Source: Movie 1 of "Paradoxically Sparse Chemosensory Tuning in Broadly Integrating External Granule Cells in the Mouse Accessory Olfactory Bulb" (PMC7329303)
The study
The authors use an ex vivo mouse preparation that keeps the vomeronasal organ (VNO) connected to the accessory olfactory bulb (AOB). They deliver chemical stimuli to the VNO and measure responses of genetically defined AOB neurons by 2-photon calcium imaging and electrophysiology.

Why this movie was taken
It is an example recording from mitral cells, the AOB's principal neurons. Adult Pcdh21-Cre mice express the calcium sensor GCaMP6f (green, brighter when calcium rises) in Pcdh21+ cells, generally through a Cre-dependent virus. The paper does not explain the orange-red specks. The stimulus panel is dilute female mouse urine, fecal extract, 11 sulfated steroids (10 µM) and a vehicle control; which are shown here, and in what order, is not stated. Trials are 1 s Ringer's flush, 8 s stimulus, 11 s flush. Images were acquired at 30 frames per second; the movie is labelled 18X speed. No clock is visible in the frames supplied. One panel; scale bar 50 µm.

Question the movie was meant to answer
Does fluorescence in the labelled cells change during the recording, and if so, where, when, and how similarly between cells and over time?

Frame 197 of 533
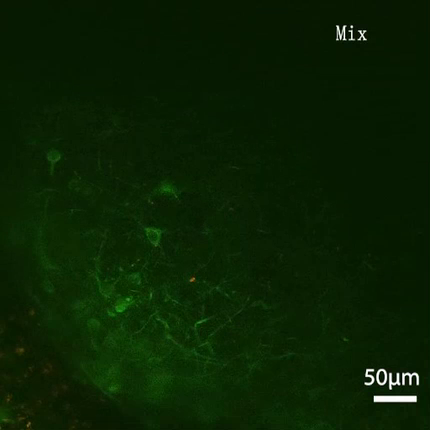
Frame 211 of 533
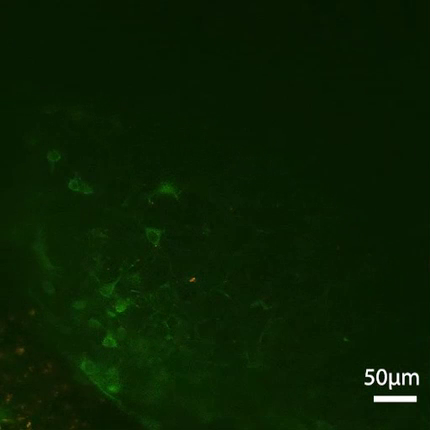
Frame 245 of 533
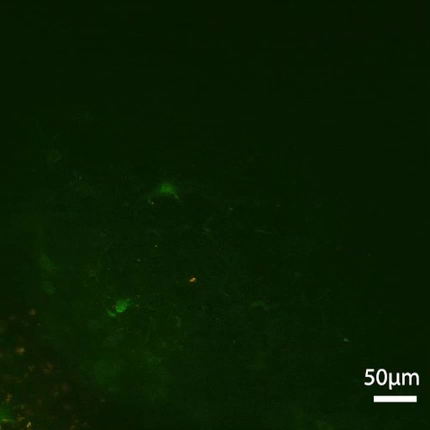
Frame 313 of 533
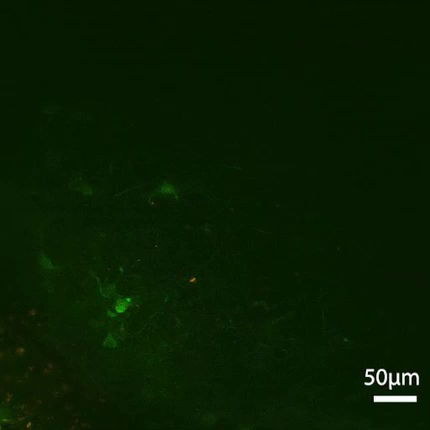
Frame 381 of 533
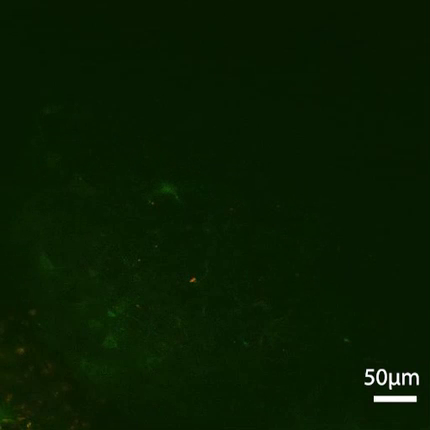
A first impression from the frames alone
A cell driven by Mix and female urine, but by none of the single steroids clearly. Seen: this soma is bright with Mix (197-213) and urine (463-507), but not evident in sampled frames of A6940, Q1570, Q3910, E1050, E4105, A7864, E0893, A7010, P3865 or P3817. The eleven steroid-style codes in the movie match the stated panel size, so Mix probably contains nothing untested, although its composition is not given. Inference: the cell may need several weak glomerular inputs together, a supralinear mixture response. P8168 is the main loophole because the cell rises around its label.

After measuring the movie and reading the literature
"Mixture-only" nerve cell actually answers one steroid
A mouse smell-processing cell that seemed to need a mixture of steroids in fact responds almost as strongly to a single steroid, P8168, as the paper's own Figure 1 shows for the same cell.

Mitral cells collect input from vomeronasal neurons through several glomeruli, so a cell answering a steroid mixture but none of its parts would suggest that it needs several weak inputs at once. The first reader proposed this for one triangular, ring-shaped soma and named P8168 as the loophole. The loophole is the answer.

What was not tested comes first: no mixture without P8168, no pairs and no doses were given, so the cause of the Mix response is inferred. The evidence is one cell and two plotted repeats.

The observation is half right. The soma is nearly invisible at rest and brightens strongly with Mix and female urine, from about 1 to 29 and 27 grey levels after subtracting its surround. Ten of eleven steroids and the methanol vehicle leave it within noise. Drift is below one pixel and the soma keeps its plane. The eleventh steroid, P8168, comes last, during the urine decay. There the soma jumps 11 levels in four frames; no other stretch outside Mix and urine exceeds 2.7 in 485 windows. About three somata in the field do this. The jump begins slightly before the printed label, which counts against it, but labels lag the images late in this movie, and the jump starts one trial length after the urine rise.

The source paper settles it. Figure 1B circles this soma as ROI 2. Figure 1C plots it in two stimulus orders; the second is this movie's. In the first, P8168 came from baseline and gave ΔF/F of about 1.4, against about 1.5 for the blend (my axis readings). So P8168 was followed by a rise in two of two presentations. Figure 1A calls stimulus 15 the sulfated steroid blend; that it contains P8168 is inferred from its name, as I did not find the recipe.

The cell is therefore most simply a P8168- and urine-responsive mitral cell, with a small feces response in the authors' traces. Comparing Mix with the ten other steroids does make this soma look supralinear, but leaving out the effective ligand would produce that. A small E0893 bump in one repeat, and saturation, leave room for minor mixture effects.

Such tuning is ordinary: Figure 2B has a block of P8168-responsive mitral cells and Figure 5C puts them at roughly a tenth. Movies 2 and 3 show other cell types and gave no convincing Mix-only cell. In rat main bulb, mixture responses mostly follow smooth summation of components (PMC2258318). I score it low: real signals, unsupported interpretation, and the cell already plotted in the source paper.

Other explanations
1. Supralinear integration needing several weak inputs (~3%). For: 10 of 11 steroids are flat in the movie. Against: P8168 alone from baseline gives about 0.9 of the blend peak.
2. The P8168 rise is a urine rebound or spontaneous event (~3%). For: it starts before the label. Against: labels lag images late in the movie, no comparable step in 485 other windows, and P8168 drives the cell in the other repeat without urine before it.
3. A higher ligand dose in the Mix. Untested, recipe not found; possible contributor but not needed.
4. Drift or focus (<1%). Against: sub-pixel drift, smooth rise and decay, same tuning in both repeats.
5. Neuropil contamination. Accounts for the apparent feces rise under my ROI, not for Mix, urine or P8168, which survive ring subtraction.

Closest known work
PMC7329303 (source, opened): same cell, same recording, plus a second repeat; plots the P8168 and blend responses without a mixture claim in the passages read. Nothing is left as new beyond saying that this cell's blend and P8168 peaks are about equal, which the figure already shows.
PMC2258318 (opened, keyword passages): rat main olfactory bulb mitral/tufted cells; over 80% of odorant responses fit smooth summation of air and component inputs through a sigmoid, with example cells showing direct summation. Same question of mixture against components; differs in bulb, species, stimulus and method.
PMC4501179 (search abstract only, not opened): V1r receptor tuning to sulfated steroids, not mitral cells or mixtures.
Four searches listed no paper on supralinear steroid mixtures in AOB mitral cells; matches are to titles and abstracts only.

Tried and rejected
Compared Mix with the maximum and sum of the ten other steroids per pixel. Most of the field is at or below the sum; the three positive somata all also rise around P8168, so leaving P8168 out can create the apparent supralinearity. The blob test also listed one small spot at (135,341), 78 px, with Mix above every single and no P8168 step (-1.1); Mix 20.9 is below the sum of its singles there, since Q1570, Q3910 and P3817 alone give 26, so it is not supralinear. A whole-field onset trace failed for a wrong axis and was replaced by a per-trial onset measure, whose MeOH and weak-trial values are not trustworthy. The same test in Movies 2 and 3 gave 1 and 0 candidate blobs; the Movie 2 one also rose with MeOH (+12) and was rejected. A soma-specific feces response was rejected from the movie because the surround rises equally, although the authors' trace shows a small one, ~0.4-0.45 by my reading.

